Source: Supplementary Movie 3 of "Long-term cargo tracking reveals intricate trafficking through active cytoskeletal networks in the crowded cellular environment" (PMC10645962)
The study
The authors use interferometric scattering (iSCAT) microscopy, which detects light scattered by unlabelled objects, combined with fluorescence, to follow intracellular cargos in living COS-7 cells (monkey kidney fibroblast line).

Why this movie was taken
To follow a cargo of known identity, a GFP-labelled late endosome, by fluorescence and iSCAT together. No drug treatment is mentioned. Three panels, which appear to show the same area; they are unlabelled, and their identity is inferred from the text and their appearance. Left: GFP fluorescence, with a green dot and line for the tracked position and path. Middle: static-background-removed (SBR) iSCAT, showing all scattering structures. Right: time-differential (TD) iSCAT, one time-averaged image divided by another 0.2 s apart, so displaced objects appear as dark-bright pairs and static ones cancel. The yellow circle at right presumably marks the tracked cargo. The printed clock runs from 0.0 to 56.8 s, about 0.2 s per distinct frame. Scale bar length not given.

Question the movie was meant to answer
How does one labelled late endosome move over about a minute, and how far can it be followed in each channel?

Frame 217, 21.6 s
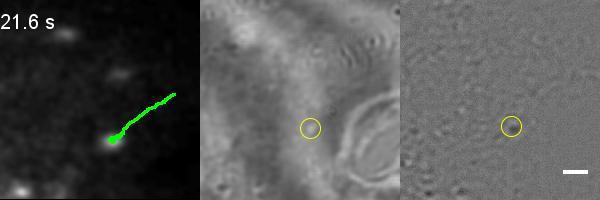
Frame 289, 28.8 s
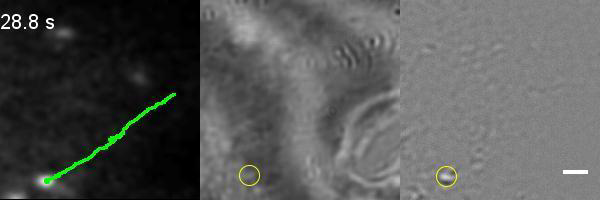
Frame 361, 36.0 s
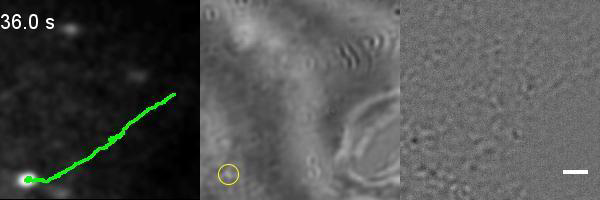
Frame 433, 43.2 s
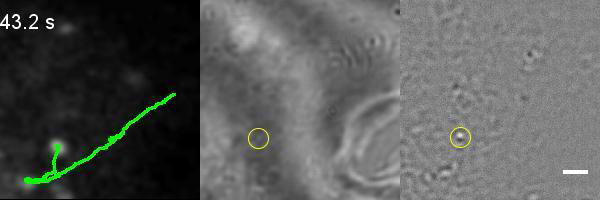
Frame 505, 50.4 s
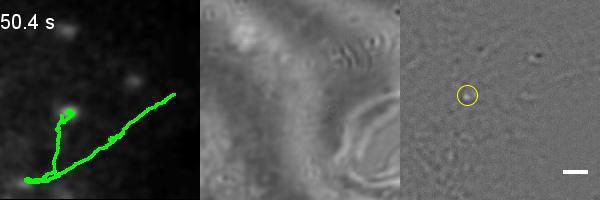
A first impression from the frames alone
The endosome later turns off its old line at almost exactly the spot where it had hesitated about 15 s earlier. Seen: at 25.9 and 27.5 s the endosome is nearly still at one point on its outbound line. After travelling on, bending, parking and reversing, it returns along or beside that line. It turns steeply away at a foot that overlaps the earlier pause position to within a small fraction of the GFP spot width (closest to the 27.5 s position). The notes record the pause and the later turn but not that they share a place. Inference: a fixed feature may sit there, such as a microtubule crossing or an ER or organelle contact. It could have stalled the cargo on the first pass and offered a second track on the return. If so, some pauses mark track geometry and not only random motor detachment. Established: cargos are known to pause, pass or switch at filament crossings. One coincidence in one cargo could be chance.

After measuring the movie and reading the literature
Endosome turns near, not at, earlier pause
In one late endosome (one pause, one turn), the cargo came back on a slightly shifted line and turned onto a steep path 0.15 to 0.24 micrometres from where it had paused for about 2.7 seconds on its way out; chance alone could give such nearness, and whether the two events share a cause is untested.

The question is whether a late endosome, coming back along its old path, left it where it had hesitated earlier. If so, some pauses might mark junctions. The decisive tests, labelled microtubules or ER and many returning cargos, could not be run, and the two tests that could be run went against a shared point. Everything below is one pause and one turn in one cargo.

Both events are real. The endosome slows below 0.16 um/s for 2.7 s (frames 254-280). It then moves on, bends, parks until about frame 404, reverses, and turns steeply at frames 417-422, moving slowly for about 0.6 s. The places are close but not the same. Plotted dot, my GFP fit and TD-iSCAT circles separate them by 0.15, 0.24 and 0.21 um, all in the same direction; a poorly updated SBR circle gives 0.39 um. That is a third to half of the GFP spot width. Local drift is about 0.2 px. Nor did the return follow the old line up to the pause: from frame 413 it ran 0.10-0.18 um beside it, having departed about 0.5-0.65 um earlier, near the outbound bend. The first reader's 'small fraction of the spot width' is too strong.

Placing the turn at random on the last 40-80 px of the outbound path puts it this close to this pause in 14-38% of positions, 7-10% for 160 px, and more often if any pause or bend would have counted.

The crossing idea has some support. Supp. Fig. 13d,e plots this cargo as endosome #4. One other endosome, #3, follows the same steep corridor and crosses the outbound line about 0.2 um from the fork, read by eye. Against it, activity maps, scattering averages and a search for earlier GFP traffic showed nothing clear at the fork. A crossing remains inferred, and its role in the pause is untested.

While the endosome was parked, a second GFP object joined: the combined signal rose from about 37k to 55k, and when the tracked spot left at about 33k, a fainter spot stayed. Brightness favours the original endosome leaving, but exchange is not excluded.

The paper plots the trajectory; the passages I read do not comment on the near-coincidence. It already describes road changes at intersections, a cargo stopping twice at one obstacle, and a returning cargo taking a new branch at a crossing. No repeat was measured: 0 usable of 3 movies opened.

Verdict: a statistically weak near-coincidence at a plausible crossing, and an ordinary instance of known behaviour.

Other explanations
1) Chance nearness picked out by eye, pause and turn unrelated (about 0.35; compatible with a real crossing that only set the turn). FOR: 14-38% overlap for turns within the last 40-80 px, up to 63% if any pause or bend counts. AGAINST: 7-10% if the turn could fall on the last 160 px; LE #3 crosses close by.
2) One crossing or other fixed feature caused both (about 0.2). FOR: the offset is below the 393 nm mean cargo size given in the paper; LE #3. AGAINST: displaced turn, shifted return line. ER or organelle contact was not imaged.
3) Identity exchange while parked (about 0.1). FOR: a second GFP object joined and one stayed. AGAINST: the fainter object (peak about 123-138, partly at the image edge) resembles the one left behind (about 133-143), and departing signal (about 33k) is near arriving (about 37k). If true, 'the same endosome' fails.
4) Registration, drift or overlay artefact (under 0.1). Dot, GFP and TD agree on direction; local drift is 0.2 px. The dot and GFP fit differ by about 2 px in the pause, and a faint blob near (57-60,190-196) may pull the fit down, so 0.24 um may be too large; the dot gives 0.15 um.

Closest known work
Nearest paper opened: PMC10645962 (source). Same: this cargo and its path are plotted; Supp. Fig. 18b shows a return, a pause at a crossing and a new branch; Fig. 4 shows one dimer stopping twice at one obstacle. Left as new: only the measured 0.15-0.24 um distance between an outbound pause and a later turn in one endosome.
PMC9035719 (iScience 2022, opened, three passages): cites work on axial motion at microtubule intersections; no revisit test in those passages.
PMC5482975 (J Cell Sci 2017, NOT opened; abstract opening): microtubule architecture makes large vesicles pause; a later turn at the same site is not mentioned in that opening.
PMC8316374 (Nat Commun 2021, NOT opened): ER tethering lowers endolysosome motility, relevant to the contact rival.
PMC12937800 (Biomolecules 2026, NOT opened): pauses as active motor states, a rival cause of pauses.

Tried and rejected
A first tracker stuck on the accumulated green line and was replaced by an overlay-masked GFP fit plus a dot filter. SBR circles were given little weight at the turn because they hold one position while the dot moves. TD activity maps were contaminated by the cargo itself and gave no clear prior traffic at the fork; SBR averages showed no distinct structure there. A search for another GFP object on the steep route found only the faint blob below it in frames 1-225; the 226-250 window found the tracked cargo. Movie 1 tracking failed. Title searches for microtubule-intersection papers did not return the intended papers. Not run, for lack of data or calls: many-cargo test, tracking of Movie 13, timing of LE #3.

